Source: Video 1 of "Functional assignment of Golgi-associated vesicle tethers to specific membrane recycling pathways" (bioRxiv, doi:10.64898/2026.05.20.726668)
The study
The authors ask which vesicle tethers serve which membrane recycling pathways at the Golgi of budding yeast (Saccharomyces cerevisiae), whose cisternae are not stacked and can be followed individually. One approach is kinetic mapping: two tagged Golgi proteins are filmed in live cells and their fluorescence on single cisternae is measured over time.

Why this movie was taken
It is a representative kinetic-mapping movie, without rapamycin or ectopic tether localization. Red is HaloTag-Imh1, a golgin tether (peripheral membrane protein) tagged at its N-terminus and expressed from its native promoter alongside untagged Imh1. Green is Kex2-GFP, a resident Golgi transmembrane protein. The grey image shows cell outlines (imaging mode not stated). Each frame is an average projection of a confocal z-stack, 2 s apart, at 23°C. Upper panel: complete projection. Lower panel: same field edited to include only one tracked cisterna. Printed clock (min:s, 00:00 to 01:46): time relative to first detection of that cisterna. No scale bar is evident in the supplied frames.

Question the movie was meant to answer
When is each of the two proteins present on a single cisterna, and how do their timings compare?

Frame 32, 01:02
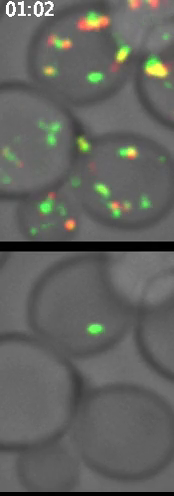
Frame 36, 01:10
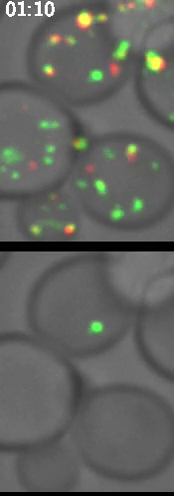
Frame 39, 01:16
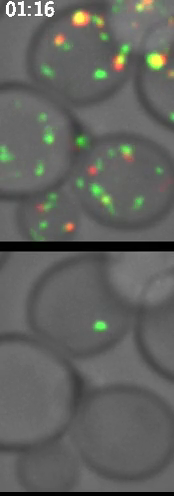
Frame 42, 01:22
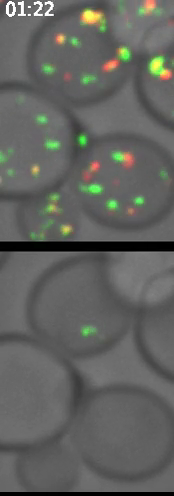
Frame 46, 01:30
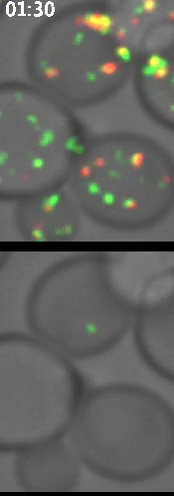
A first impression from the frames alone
An Imh1-rich body appears against a Kex2-bearing one, stays paired with it for about 15-20 s, then fills with Kex2 as the partner dims. Seen: a largely mixed spot at 01:08 (frame 35) resolves by 01:10-01:14 into a Kex2-rich body and an Imh1-rich body in contact. They stay paired through about 01:24 while Imh1 grows. The Kex2 partner is weaker by 01:26-01:30 as the Imh1 body becomes mixed, and that body is strongly mixed by 01:42-01:46. Inference: an older cisterna could supply Kex2 to a young neighbour over a very short distance, through locally captured vesicles or a transient connection. Alternatively, one cisterna may have sorted into two parts. No carrier is seen, and two independent cisternae at different depths could look the same in projection. The notes treat this neighbour mainly as an overlap problem rather than a possible donor.

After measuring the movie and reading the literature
Two neighbouring yeast Golgi compartments, apparently ageing separately
In one yeast cell, a young Golgi compartment sits beside an older one for about 16-18 seconds and then gains the enzyme Kex2 while the older one loses it; the timing is like that of other compartments without a close neighbour, so a direct hand-over is neither needed nor ruled out.

The tests that would settle this, depth of the two bodies and tracing of Kex2 between them, cannot be run on a projected movie. What can be said rests on one pair and indirect controls.

Yeast Golgi cisternae lie scattered and age individually. Imh1, a vesicle tether, arrives first; Kex2 follows in vesicles thought to come from older cisternae. The finding asks whether one older neighbour supplied one young cisterna.

The described sequence is there. In frames 36-44 a Kex2-rich body (A) and an Imh1-rich body (B) stay 6-10 pixels apart, about 0.2-0.35 um, wider than the red-green offset inside a single cisterna (at most 3.6 pixels). B's Imh1 doubles. Its Kex2 stays low to about frame 41, then rises from 51 to 159 by frame 47 while A's falls from 224 to about 60-100. The steepest change comes when they are already 0.5-0.8 um apart. Spots here merge and split from early on, so earlier identity is insecure.

Is a donor needed? I followed Imh1-first bodies, fitting out neighbours' light; the method recovers B, with a lag of 18 s. Of 14 tracks, three of four with a close Kex2 neighbour gained Kex2 after 10, 18 and 20 s; three of ten without did so after 8, 16 and 20 s. Close neighbours do not shorten the lag. They are followed by gain more often, which leans the other way, but the numbers are small and several tracks end early. A cruder tracker had suggested shorter lags near neighbours; it missed B and counted neighbours' light.

A and B are anticorrelated at -0.84. Seven of 17 Kex2 spots in other cells, which cannot be donors, give -0.5 or lower against B, though only one equals A. Summed Kex2 of the pair is roughly constant, as transfer predicts, but also as coincidence allows. Pairing this persistent occurs in about 5-20% of rotated or rotated-and-shifted layouts, depending on the cut-off.

I therefore favour two cisternae of different age, each on its ordinary course, at about 70%. Supply from A by local vesicles remains possible (15%). Sorting within one cisterna is published and may apply to frames 35-37; a lasting connection is unlikely because B stays Kex2-poor for some 10 s beside A.

The paper plots another cisterna from this movie and averaged Imh1-Kex2 timing, and states older-to-younger recycling. I found no analysis of pairs. The other video opened is cryo-tomography, so repetition cannot be tested.

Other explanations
1. Local donor: A supplies Kex2 to B by short-range vesicle capture. For: reciprocity, near-constant sum, A's correlation among the strongest, 3/4 v 3/10 gain, Imh1 tethers Kex2 vesicles. Against: same lags without a close neighbour, 7 of 17 spots in other cells also anticorrelate, steepest change while 0.5-0.8 um apart. Distance alone does not exclude vesicles. About 0.15.
2. Transient membrane connection. For: contact and separation of yeast cisternae are described as possible temporary continuity. Against: no bridge seen; B stays Kex2-poor through about 10 s of closeness. About 0.03.
3. One cisterna sorted into zones. For: such zones are published and frame 35 looks mixed. Against: later separation of 14-21 px. About 0.07, higher for frames 35-37 only.
4. Overlap or identity swap makes the yellowing. For: crowded area, overlap again at frames 48 and 50. Against: B is mixed in frames 46, 47, 49 and 51 with a separate green spot visible. About 0.05.

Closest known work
Nearest: the source paper, PMC13228508 (opened by DOI). Same movie, same Imh1-then-Kex2 order, same proposed older-to-younger recycling with Imh1 as tether. Different: no neighbour pair examined.
PMC12458367, Krahn 2025 preprint (opened): Kex2-vesicle capture; late proteins recycle from older to younger cisternae by AP-1/Ent5. No pair analysis in the passages read.
PMC6504898, Kurokawa 2019 (opened): segregated zones in one cisterna, contact and separation of cisternae; other markers.
PMC5047698, Ishii 2016 (opened): segregated early and late markers in maturing cisternae; other markers.
PMC10950332, Tojima 2024 (opened): Imh1 timing with Sys1; ERGIC/cis-Golgi contact with ER exit sites, not between late cisternae in the passages read.
PMC3397496, PMC8999060 (not opened, search text only): kiss-and-run model.
Left as new: only the question whether neighbours are preferred donors, which this movie does not answer.

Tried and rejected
- Misregistration: rejected (0-0.5 px; single-cisterna offset at most 3.6 px). Bleaching: regional totals flat, and Methods state correction.
- Persistent pairing beyond chance: not established. Layouts that equal or beat the observed pairing: 4.9-14.5% with rotation plus time shift, 9.6-20.5% with rotation only; same place at other times 0%, 34% and 21% at 8, 10 and 12 px. The 8 px result leans towards a real association; the pair was chosen after the fact. My first draft's '5-31%' was wrong (it mixed in another count).
- Red-green proximity excess, 0.64 v 0.17 within 6 px: unusable, since doubly labelled spots inflate it.
- Crude tracker: fails to detect B, dropped; its contrary result is reported above.
- Joint-fit tracker: counts shift with settings. Linking 9 px: near 3/4 (18, 20, 24 s), far 4/11 (6, 8, 16, 20 s). Linking 7 px: near 2/4 (18, 20), far 2/9 (16, 20). At no setting are near lags shorter.
- Single tracked-cisterna correlation of -0.72 was one chosen control; replaced by 17.

